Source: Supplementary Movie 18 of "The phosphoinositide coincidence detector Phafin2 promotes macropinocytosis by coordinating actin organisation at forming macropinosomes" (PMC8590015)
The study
The authors ask what Phafin2, a protein with PH and FYVE domains, does in macropinocytosis, the actin-dependent uptake of extracellular fluid into large vesicles (macropinosomes) that form from membrane ruffles. They image live cultured human cells, mainly hTERT-RPE1 retinal pigment epithelial cells, normally stimulated with hepatocyte growth factor (HGF) just before imaging, and compare wild-type cells with CRISPR/Cas9 Phafin2 knockouts.

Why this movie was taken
To compare the actin crosslinking protein Filamin A in cells with and without Phafin2. Left panel: wild-type (WT) cell. Right panel: Phafin2 knockout (Phafin2 -/-) cell. Red in both is Filamin A (probably the mCherry-FilaminA fusion listed in the methods); no other marker is shown, so membranes and vesicle identity are not labelled separately. The cells are most likely RPE1, though the caption does not say so. Deconvolved fluorescence images, one every 5 s, from 0 to 600 s by the printed clock. Scale bars 10 µm.

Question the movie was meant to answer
Where is Filamin A in relation to macropinosomes over time, what happens to these vesicles, and do the two genotypes differ?

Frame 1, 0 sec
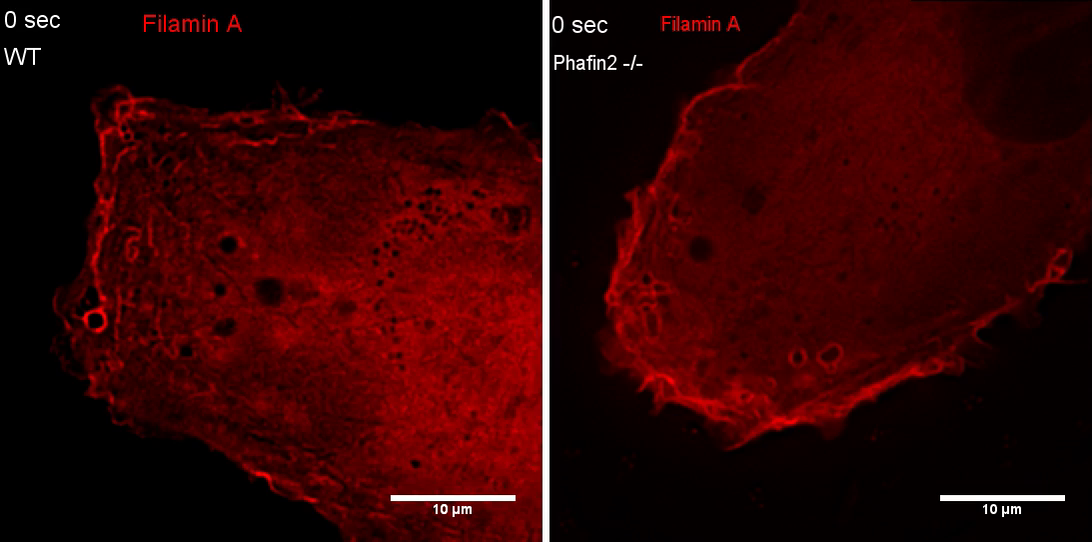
Both cells are ruffling at their margins, where Filamin A, a dimeric crosslinker that ties actin filaments into a springy network, is concentrated in folded cortex above a diffuse cytosolic pool. In macropinocytosis, growth factor signalling drives actin-rich ruffles that curl and close into fluid-filled vesicles. A newborn macropinosome inherits some of this actin meshwork and must shed it or pass through it to move inward, fuse and mature. Phafin2 binds phosphoinositides through its PH and FYVE domains, so the experiment asks whether losing it alters how Filamin A leaves the vesicle and whether the vesicle survives.

The vesicles appear to be at different stages already. In the wild-type cell, a ring of Filamin A about 2 µm across sits at the ruffling edge, probably a new macropinosome or a cup seen in cross-section. Deeper in, rimless voids of similar size exclude the cytosolic protein, as uncoated vesicles would, and smaller voids cluster further inside. The knockout also forms loops at its edge, and two Filamin A-coated rings of 1-2 µm lie just inside the margin, near other rimless voids. Coated profiles therefore form without Phafin2; one frame cannot show how long coats last, or whether every ring is sealed.

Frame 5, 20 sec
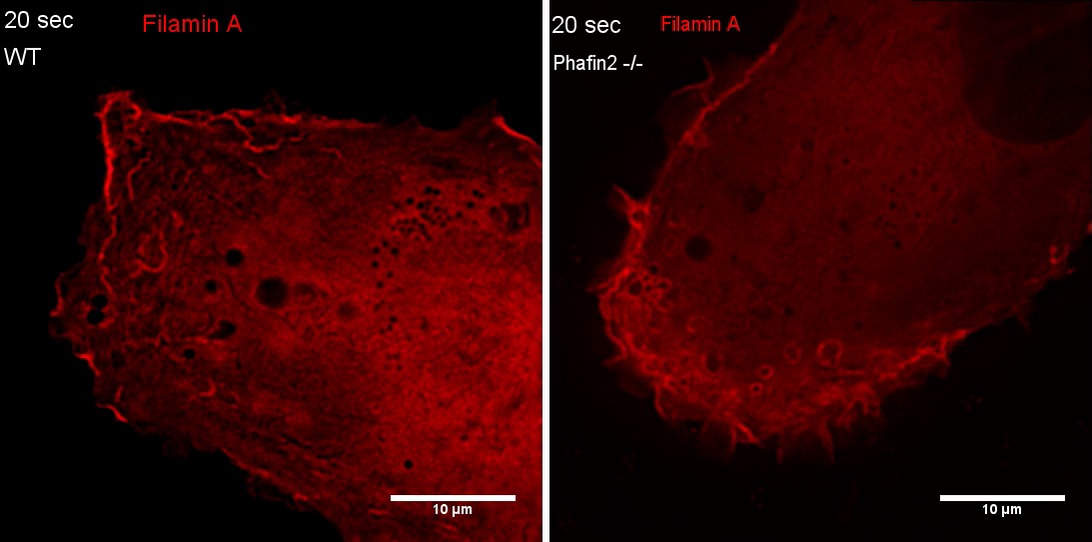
The wild-type vesicle at the ruffling edge appears to be shedding its Filamin A. Its bright rim becomes incomplete by about 10 s and is mostly gone by 20 s, yet a dark lumen remains there. The irregular recess beside it, still edged by ruffle folds at 0-10 s, rounds up into a second weakly rimmed void by 20 s, probably another cup closing. A surviving lumen argues for coat loss, probably as the actin beneath it disassembles, rather than the vesicle simply leaving focus. It also makes a sealed macropinosome likelier than an open cup, though a membrane marker would be needed to prove it. Further from the edge, a dimmer, almost rimless void of about 1.2 µm comes into view at 20 s.

In the knockout, the two rings inside the margin lose Filamin A more gradually: the smaller is now faint, while the larger still has a thin rim. Two smaller coated rings have become distinct closer to the edge, one by 5 s and another by 15 s, as the adjacent margin unfolds into spiky ruffles. Phafin2 loss therefore blocks neither ruffling nor coated-vesicle formation. Because the vesicles' ages are unknown, the slower fading is not yet a genotype difference.

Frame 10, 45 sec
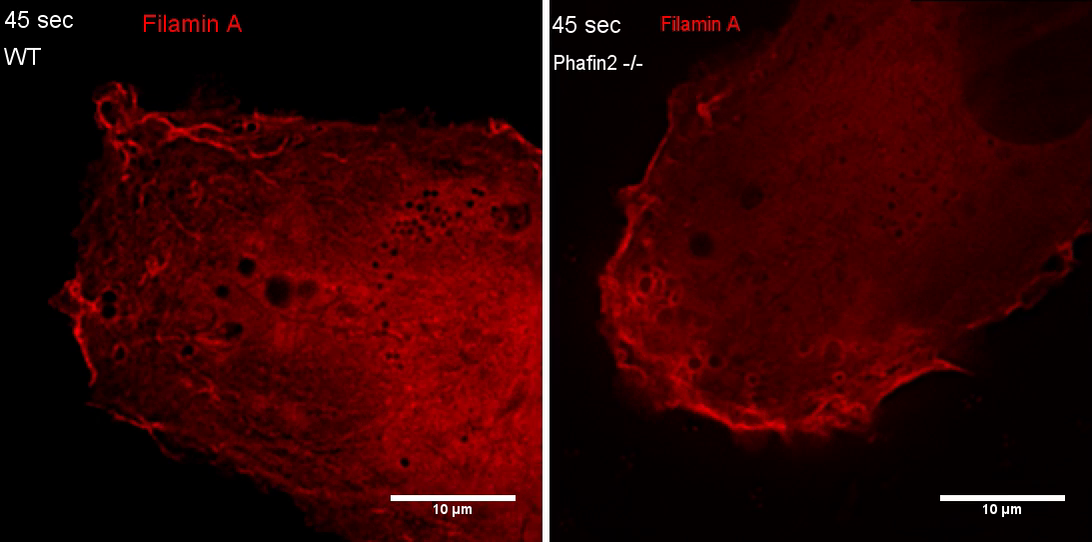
Filamin A coats can also be lost quickly without Phafin2. In the knockout, a new coated ring brightens just inside the ruffling margin at about 30-35 s, then thins to a dark void with little rim by 45 s, beside a similar weakly rimmed void. That roughly 15 s turnover resembles the wild-type vesicle's, so early uncoating probably does not need Phafin2. The larger of the older inner rings also thins, leaving a dim lumen with a faint rim by 45 s, so it too may be uncoating. The smaller one sharpened again at 30-35 s before thinning, through brief recoating or a shift in focus. Loops at the side margin stay coated, while nearby spiky ruffles fold back into a dense cortical band.

In the wild type, the paired voids persist without regaining a strong coat and move inward by under 1 µm, as do deeper voids, while ruffling shifts to the corner and tip of the cell. Another wild-type vesicle behaves differently. The almost bare void behind the edge gains a Filamin A rim from about 35 s and shrinks from about 1.2 to 0.6 µm by 45 s. Bare vesicles can therefore re-engage actin even when Phafin2 is present, perhaps while still within reach of the cortex.

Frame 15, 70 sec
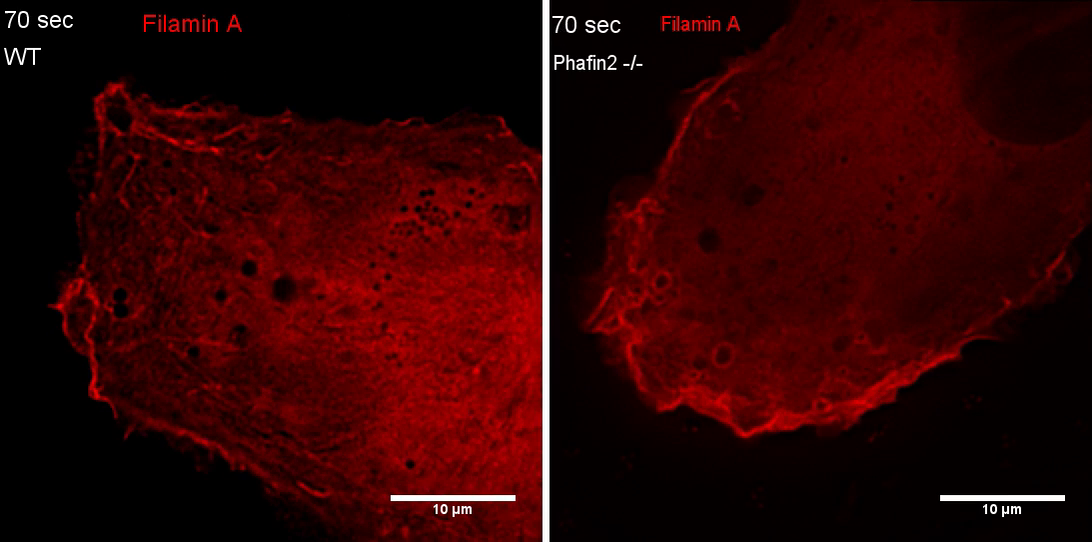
A Phafin2-knockout vesicle appears to gain a strong Filamin A coat after being almost bare. Of the two weakly rimmed voids inside the ruffling margin, the inner one is small and nearly bare at 50 s, is about 1.5 µm across with a thin rim at 55 s, and carries a distinct coat from 60 to 70 s. So large a change within 5 s could include fusion or another vesicle entering focus. The second void stays beside it with little rim, so neighbours in the same cortex differ. The larger of the older inner rings has become a bare void by 55 s and keeps its lumen to 70 s, so this knockout vesicle completes uncoating. A ring at the side margin stays coated throughout, beside renewed spiky ruffling.

Recoating is not confined to the knockout. The wild-type vesicle that had gained a rim contracts to about 0.4 µm and is gone by 60 s, leaving no bare lumen. Actin may have squeezed it shut or closed over a vesicle already emptying, though it could have left focus. The paired voids remain largely bare near the edge, and ruffles at the tip and corner open into broad Filamin A-lined loops, probably cups that have not yet closed. Any genotype contrast must therefore be one of frequency or duration, and this one still rests on very few vesicles.

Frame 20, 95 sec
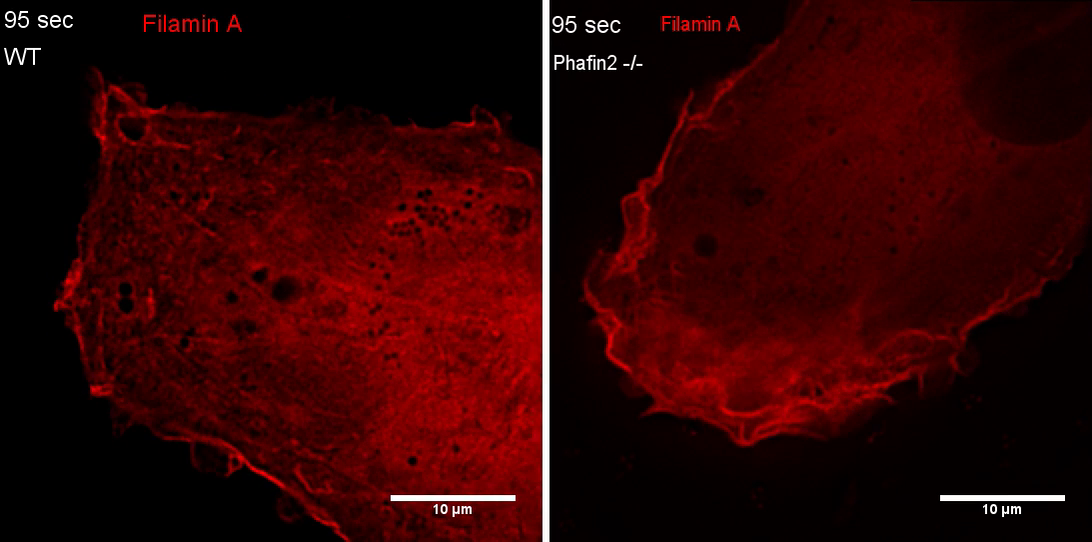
The recoated Phafin2-knockout vesicle does not visibly survive as a bare void. Its Filamin A ring persists at 75 s, fades at 80 s and is unrecognisable by 85 s, and the ring near the side margin is lost over a similar period. The bare void beside it and the older uncoated void near the ruffling margin also lose contrast and are gone by about 85 s. A diffuse Filamin A-rich zone spreads behind the ruffling edge over the same 10 s, as the cortex folds into stacked ruffles. Because coated and bare vesicles vanish together, a thickening cortex that hides them or pushes them out of the focal plane is at least as likely as collapse or fusion back with the plasma membrane. A deeper rimless void stays sharp, so a focus shift across the whole cell is unlikely.

The wild-type paired vesicles remain distinct and bare as they edge inward. At the corner, the open Filamin A-lined loop becomes a compact, rimmed profile about 2 µm across and moves inward by 1-2 µm, probably a cup closing or newly closed. The broad loop at the tip instead folds flat without leaving an obvious vesicle, so wild-type cups can fail too.

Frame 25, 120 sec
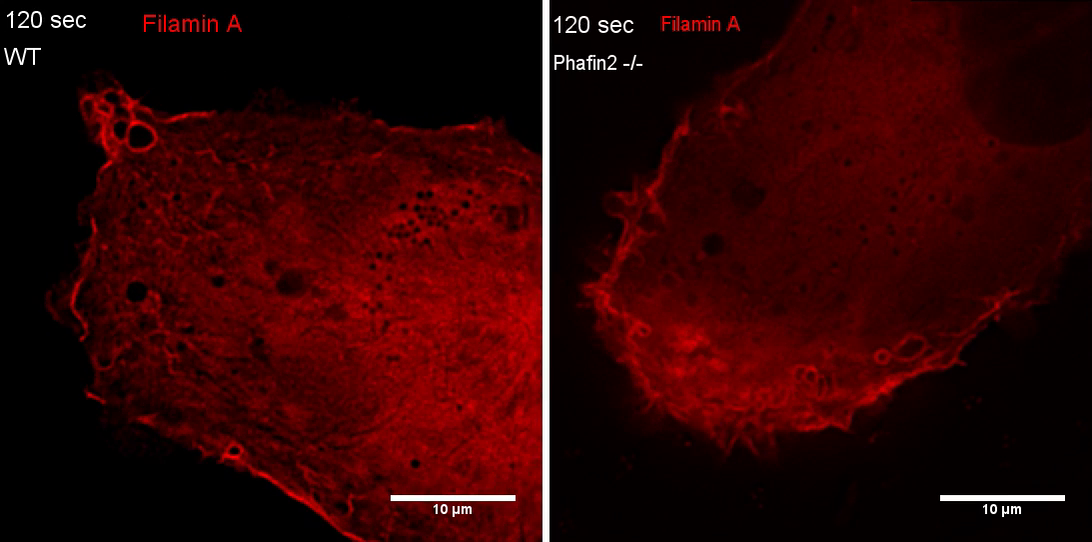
The wild-type cell's paired bare vesicles appear to fuse with each other. They are distinct at 95 s, joined at 100 s, and a single larger round void of about 1.6 µm from 105 s onward. The increase in size fits pooled contents better than loss of one vesicle. Shedding the actin-Filamin A meshwork probably lets the membranes come close enough to dock and fuse. At the corner, the earlier profile rounds into a brightly coated, continuous ring of about 2 µm beside smaller coated loops, which strengthens the case for closure.

The knockout keeps making coated profiles. Small rings appear behind the side margin by 100 s and mostly fade by 120 s without leaving clear bare voids, while others sharpen within the Filamin A-rich ruffling zone. A larger side-margin loop rounds up by 105-115 s around a lumen of nearly 2 µm. At 120 s its outer side breaks into spiky ruffles and its inner rim thins, but the lumen remains, so this may be a cup that has closed and begun to uncoat rather than one that failed. The deep bare void persists, so not every knockout vesicle is lost.

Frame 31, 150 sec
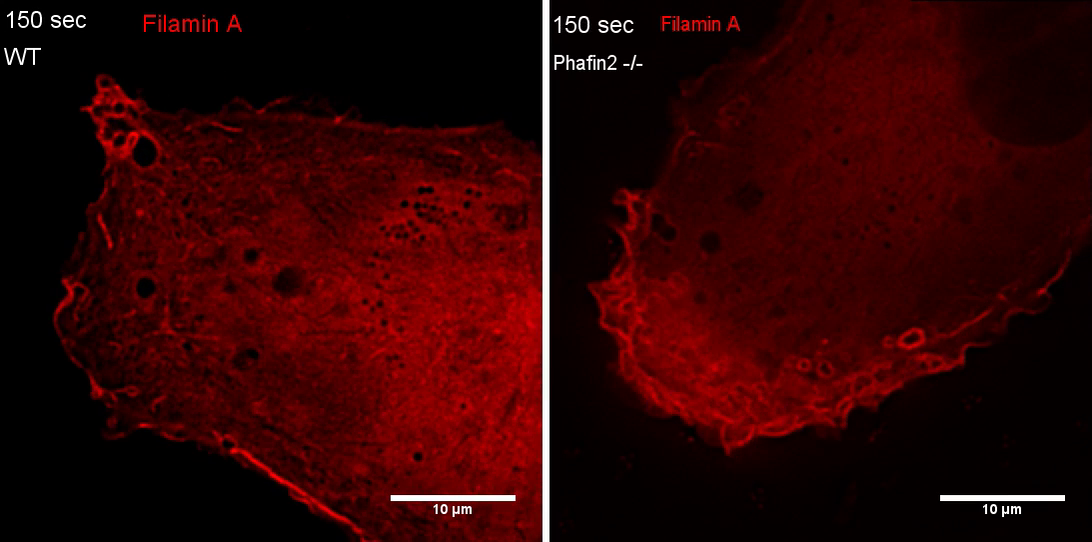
The wild-type corner vesicle now sheds its Filamin A, repeating the sequence seen at the front edge. Its bright, continuous ring thins mainly after 140 s, leaving a nearly bare lumen of about 2 µm by 150 s, with rim only where small coated loops press against it. Since the compact profile had formed by 95 s, this coat lasted around 50 s. Its lumen survives, so the coat probably disassembles while the membrane stays intact. The fused vesicle also stays bare and advances inward by under 1 µm.

The knockout completes a comparable uncoating. The lumen inside its side-margin loop shifts inward at 125 s, and from 130 s it is a single two-lobed void with only a thin rim, beside the opposite ruffle, where it stays through 150 s. A Phafin2-deficient cup can therefore probably close and shed its first coat; whether the vesicle lasts is the better test.

Behind the rear flank of the ruffling front, a long loop contracts and rounds up to about 2 µm but keeps a thick coat. The small ring beside it shrinks almost to nothing; collapse or fusion with its neighbour are both possible. Two smaller rings nearby sharpen, though recoating is hard to separate from focus.

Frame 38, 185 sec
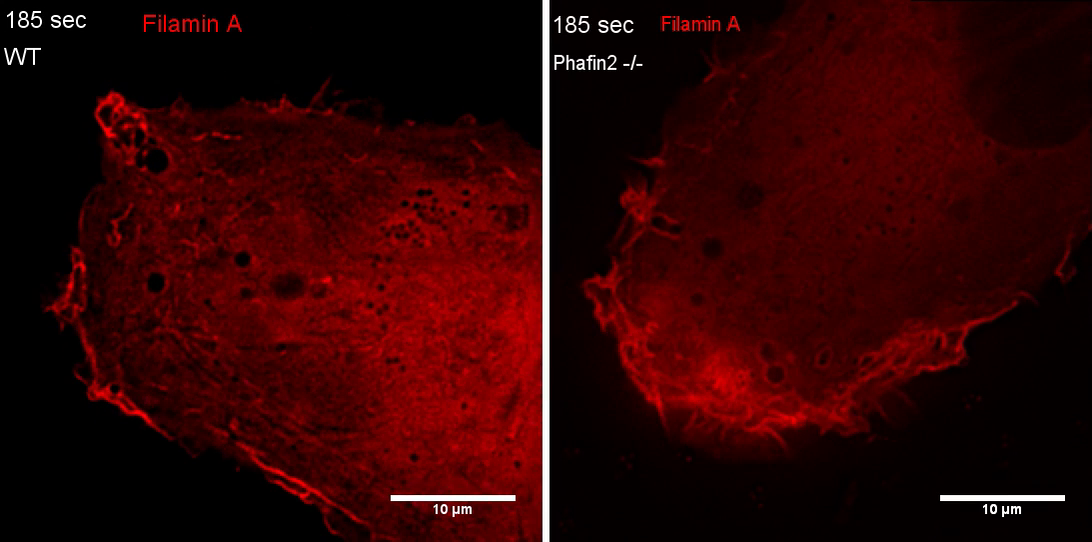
The knockout forms further bare vesicles while other coated ones disappear, so the coat's fate varies within one cell. Behind its ruffling front, a weakly rimmed void emerges around 160 s and widens to nearly 2 µm by 175 s, tapering toward the margin. By 185 s a second, round void of about 1.3 µm sits where the taper ended; a separate vesicle, division or an irregular vesicle crossing the focal plane are all possible. The two-lobed void by the opposite ruffle lasts the whole interval, but its thin rim strengthens and from 170 s a Filamin A-rich strand from the ruffle runs along one side, probably cortical actin re-engaging it.

The thick-coated flank vesicle shrinks and becomes unrecognisable by about 175 s as ruffles stack around it. Collapse, fusion with the plasma membrane or concealment could explain this. A small ring nearby keeps its coat, thinner by 185 s.

The wild-type corner and fused vesicles stay bare, the latter about 1 µm further inward, while the front margin folds back. A smaller void now abuts the corner vesicle, a possible fusion partner; both remain distinct.

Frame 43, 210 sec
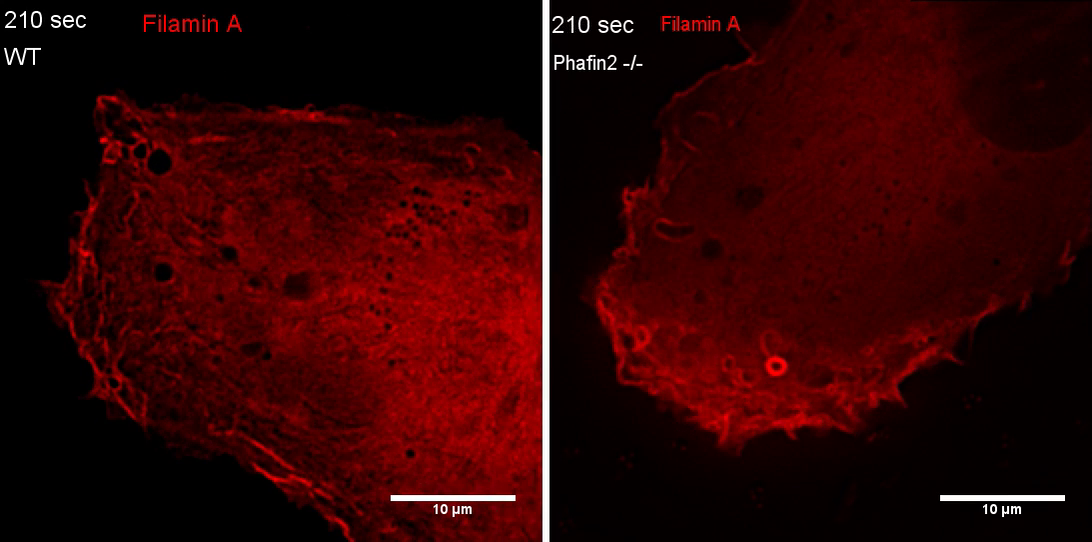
The Phafin2 knockout builds a strong Filamin A coat on a vesicle that had almost none, the clearest recoating so far. Behind the ruffling front, the round void gains an even rim by 190-195 s and a thick, bright ring by 200 s. Its dark lumen narrows from about 1.3 µm at 185 s to roughly 0.5 µm by 210 s, while the outer edge of the ring stays near 1.8 µm. The meshwork therefore thickens inward as the vesicle shrinks, as if new actin were squeezing it or following a vesicle that is losing fluid, though the bright coat's blur exaggerates the narrowing. The nearby deep void stays bare, so a whole-cell focus shift is unlikely. The adjoining void, which had been fading, is also outlined by Filamin A at 205-210 s. By the opposite ruffle, the two-lobed void has a continuous Filamin A lining and a wider waist, making one elongated vesicle about 2.5 µm long.

The wild-type corner vesicle stays bare even with small coated loops crowding beside it, and the fused vesicle moves about 1 µm further. Phafin2 may help keep actin off uncoated macropinosomes, although a wild-type vesicle recoated early in the movie.

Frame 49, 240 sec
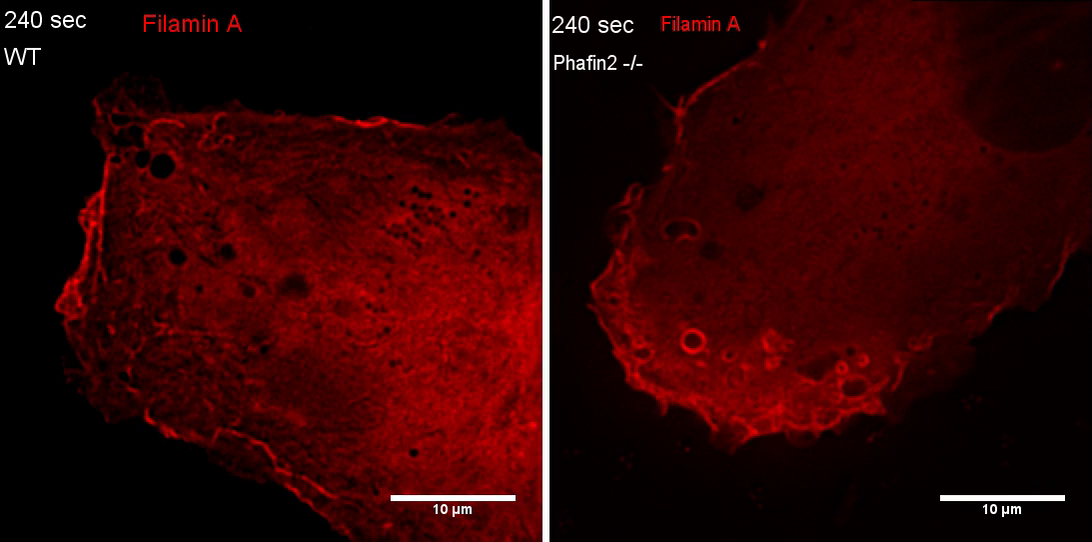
The Phafin2-knockout vesicle that built a thick coat now disappears. Its Filamin A ring shrinks from 210 s, keeps a bright coat as its lumen closes by 235 s, and is only a small bright patch at 240 s, with no bare void. Its neighbour crumples into patchy Filamin A. Collapse or fusion back with the plasma membrane would explain this, perhaps under pressure from the actin coat, although the vesicle could also have left focus.

Nearby, another vesicle gains a coat. A faint rimless void is present at 215-220 s, a thin rim outlines it at 225 s, and by 240 s it is a strongly coated ring about 2 µm across. It lies behind the margin with no visible cup, so recoating of a bare vesicle is likely, though it may also be rising into focus. By the opposite ruffle, the elongated vesicle shortens and becomes bean-shaped, keeping its rim on most sides.

The wild-type corner vesicle stays bare beside its still-distinct neighbour. The fused vesicle, also bare, moves inward by 1-2 µm, consistent with freedom from cortical meshwork.

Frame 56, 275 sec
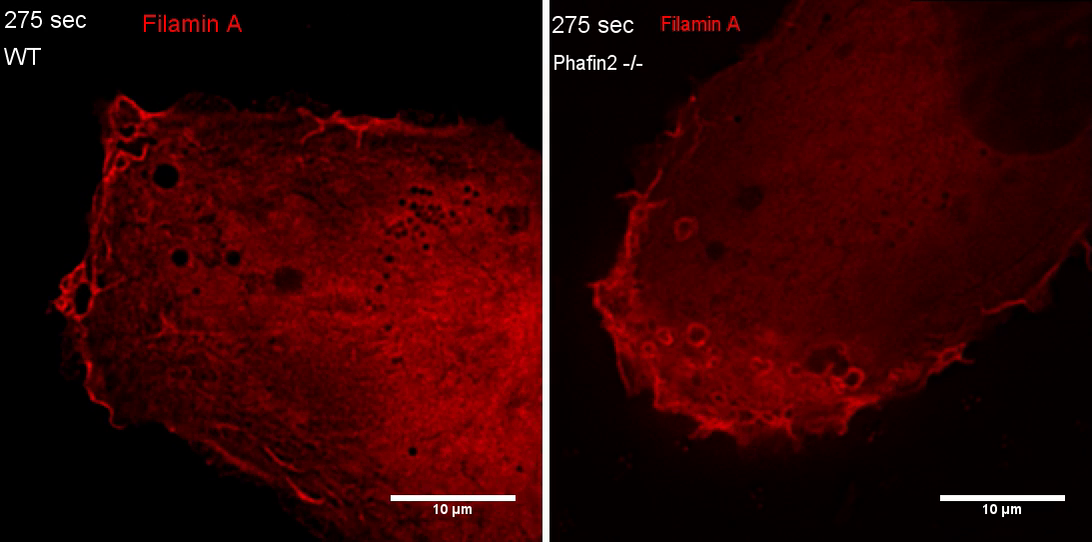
The knockout's bean-shaped vesicle by the opposite ruffle completes its Filamin A rim and shrinks, another well-resolved re-engagement with actin. The rim is open toward the margin at 245-255 s and closes into a ring by 265 s. The lumen loses its contrast by 270 s, and the ring contracts from about 2 to 1.5 µm by 275 s. The bare void beside it changes little, so a whole-cell focus shift is unlikely, but flattening or drift of this one vesicle could contribute. Contractile or growing actin may be squeezing the vesicle, or it may be losing fluid through an open connection to the plasma membrane.

The strongly coated ring thins from about 255 s and is patchy by 275 s, while its lumen stays visible, so it may be uncoating. A flank loop rounds into a ring and shrinks while coated, yet an irregular bare void next to it enlarges and its bare end lobe now touches the ring.

The wild-type corner vesicle stays bare at about 2 µm. Its small neighbour disappears by about 265 s, perhaps by fusion, though too small to enlarge it measurably. At the front tip, ruffles open a new coated loop, probably a cup.

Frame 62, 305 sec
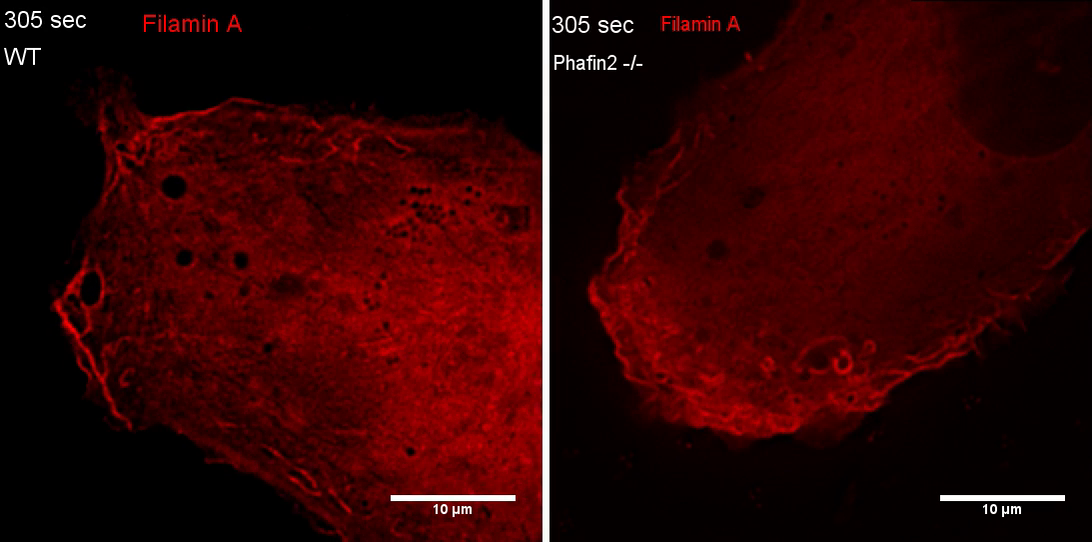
Two coated vesicles in the Phafin2 knockout now take opposite paths. The strongly coated ring behind the ruffling front finishes shedding Filamin A: its rim is broken at 280 s and gone by 295 s, leaving a bare void of about 1 µm that persists to 305 s. This vesicle had carried a coat for about a minute, so late uncoating remains possible without Phafin2. The ring by the opposite ruffle instead fades and distorts at 280 s and is gone by 285 s, leaving no bare void, while the uncoated neighbour persists. Its sequence of renewed coat, shrinkage and loss fits collapse or fusion with the plasma membrane, though neither has been seen directly.

At the flank, the rounded ring shrinks inside its thick coat, has little lumen by 290-295 s and is lost by 300 s. Next to it, Filamin A wraps the bare end lobe of the irregular void, first as a horseshoe and by 300-305 s as an almost closed ring of 1.5-2 µm. The main void, largely bare until 295 s, gains a thin Filamin A arc by 300-305 s, so cortical actin seems to be re-engaging it.

The wild-type corner vesicle remains essentially bare at about 2 µm and moves roughly 1 µm inward, even as the ruffle beside it spreads into a veil. At the tip, the new loop becomes an oval, thin-rimmed profile of about 2 × 3 µm behind the ruffle, probably a cup closing.

